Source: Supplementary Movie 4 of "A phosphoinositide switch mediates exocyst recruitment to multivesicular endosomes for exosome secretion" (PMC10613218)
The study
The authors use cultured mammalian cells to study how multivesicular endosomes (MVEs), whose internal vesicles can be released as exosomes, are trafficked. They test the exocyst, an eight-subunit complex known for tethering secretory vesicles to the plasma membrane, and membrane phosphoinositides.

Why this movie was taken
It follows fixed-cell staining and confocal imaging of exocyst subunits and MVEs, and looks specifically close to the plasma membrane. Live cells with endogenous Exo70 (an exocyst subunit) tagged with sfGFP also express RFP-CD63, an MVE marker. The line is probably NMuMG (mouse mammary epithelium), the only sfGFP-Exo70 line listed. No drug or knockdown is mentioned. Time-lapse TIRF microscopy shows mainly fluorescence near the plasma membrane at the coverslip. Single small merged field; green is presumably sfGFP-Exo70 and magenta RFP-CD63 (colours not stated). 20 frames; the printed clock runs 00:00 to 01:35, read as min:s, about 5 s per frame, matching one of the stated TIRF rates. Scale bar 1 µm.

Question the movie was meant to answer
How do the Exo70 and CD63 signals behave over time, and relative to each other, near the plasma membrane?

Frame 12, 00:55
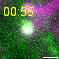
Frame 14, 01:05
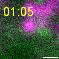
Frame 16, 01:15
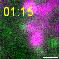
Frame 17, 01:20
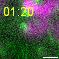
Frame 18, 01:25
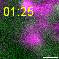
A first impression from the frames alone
Exocyst leaves the MVE within one or two samples while its CD63 stays at the membrane for about 15 s more. Seen: Exo70 covers most of the compartment at 00:55, is a pale trace at 01:00 and is essentially gone by 01:05. CD63 stays compact at the same site through 01:15. A simple move deeper would dim both markers. Known: in other work exocyst leaves secretory vesicles around the time they fuse, and exosomal CD63 can stay at a fusion site. Inference: Exo70 release may mark fusion, with exosomes left in place, a hand-over to SNAREs before fusion, or a failed tethering attempt. The uncoupling of tether loss from MVE loss is what is unexplained.

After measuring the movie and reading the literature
Tether signal fades before its endosome does
In the one endosome marked in this film, the signal of the tether protein Exo70 faded within 5-10 seconds while the endosome marker CD63 stayed for at least 10-15 seconds; whether the tether let go, the endosome fused, or a second vesicle moved off cannot be told.

No test of cause is possible with this movie: it has one arrowheaded event, no fusion reporter and 5 s sampling. What follows is an order of loss in 1 of 1 TIRF events.

That order is in the pixels. Exo70 covers the marked CD63 body for six samples (00:30-00:55). From 00:55 to 01:00 Exo70 falls about 72%, and by 01:05 it is inside the control range. CD63 over the same step goes 186 to 199 and is 176 at 01:10. A window that follows the CD63 body agrees. Display clipping is present but does not set the result. Moving deeper should dim both markers, so it is a poor account of this step.

The first reading overstates the retention. At 01:15 the compact CD63 body is 0.9 um away and only a shoulder remains, so CD63 is secure for 10-15 s after Exo70 begins to go. Nor are the markers independent throughout: over the first 15 frames they correlate (r = 0.68), and at 00:10-00:15 they rise and fall together.

Three readings survive. Exo70 may have left an endosome that had not fused: CD63 is near the site before and after Exo70, and a compact CD63 body is seen nearby later. Alternatively, two structures separated. Movie 3 makes this rival stronger: among 13 Exo70-positive tracks, the only apparent Exo70 loss with CD63 retained is a neighbouring Exo70-positive vesicle sliding off an Exo70-poor one. It is a confocal movie, so it shows that the confusion can occur, not that it did here. Third, the endosome may have fused and left exosomes. Exo70 leaves other vesicles 1.4 s after fusion in this cell type, and CD63 persists about 100 s after MVB fusion, so known behaviour would suffice.

The paper says the signals co-appear and then disappear, probably by fusion. Fig. 4e jumps from 20 to 50 s and omits the frames in question; its last panel coincides with the CD63 dimming at 01:20. Fig. 4f gives one duration for each of 50 vesicles. Supplementary Fig. 4 is fixed-cell work. The movie therefore qualifies the description of this example; it says nothing about the other vesicles or the exocyst's role in secretion.

What remains new is small: the order of loss on a single MVE. Separate Exo70 and CD63 durations for the 50 scored vesicles would be the first check, then pH-sensitive CD63 at 1 s or faster.

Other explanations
1. Two structures: an Exo70-positive vesicle or patch touches the CD63 body, then moves off (about 30%). FOR: movie 3 frames 156-182 show an Exo70-positive vesicle sliding round an Exo70-poor CD63 vesicle, separating and returning; an Exo70 lobe points up-left at 00:55 and a green-only spot lies about 0.35 um left of residual CD63 at 01:15-01:20; Exo70-only spots elsewhere vanish abruptly, most after 1-3 frames. AGAINST: green stays within about 2 px of magenta for six frames; no bright green spot is seen nearby at 01:00.
2. Fusion at about 00:55-01:00, CD63-rich exosomes left in place (about 25%). FOR: Exo70 leaves a median 1.4 s after fusion of TfR vesicles in NMuMG cells; CD63-pHluorin persists a mean 106.55 s. AGAINST: no spread, flash or step in CD63, though RFP-CD63 is not a reliable fusion reporter; the later displaced body must then be another MVE.
3. Axial retreat, bleaching, focus or display artefact (about 5%). AGAINST: depth should dim both markers; green background goes only 83 to 75 across the step; no duplicated frames. Clipping was examined.

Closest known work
Nearest: PMC6277416 (opened, passages): endogenous tagged Exo70 in NMuMG, TIRF with TfR-pHuji; Exo70 arrives a median 11.7 s before and leaves 1.4 s after fusion. Same subunit, tag and probably the same line; differs in vesicle type and in having a fusion reporter.
PMC5839777 (opened, passages): CD63-pHluorin lasts a mean 106.55 s after MVB fusion; exosomes can stick at the surface. No exocyst.
PMC6080937 (opened, passages): fused MVBs stay over 10 min after calcium stimulation. No exocyst.
PMC9671497 (opened, passages): yeast exocyst stays about as long as the tether-to-fusion time; slow imaging and tethering hot-spots can inflate tether times.
PMC11588341, PMC10497535: abstract openings only, not opened.
What is left as new: the relative order of Exo70 and CD63 loss on an individual MVE, seen once. I found no paper plotting it in 8 searches.

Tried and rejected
Joint dimming by retreat from the surface: rejected for 00:55-01:00, since magenta does not fall. Clipping as sole cause: rejected with frames 12 and 15 and the ring. General green bleaching: rejected. Repeated frames: none. Gaussian fits often hit the width bound, so amplitudes were not used. Centroids cannot separate attachment from overlap. Movie 3 as replicate: the only loss flagged is a neighbour artefact, and confocal tracking of crowded GFP-Exo70 vesicles does not test membrane events. One long movie-3 track showed joint decline of both markers (118 to 95 and 163 to 110), which is not an uncoupled loss.

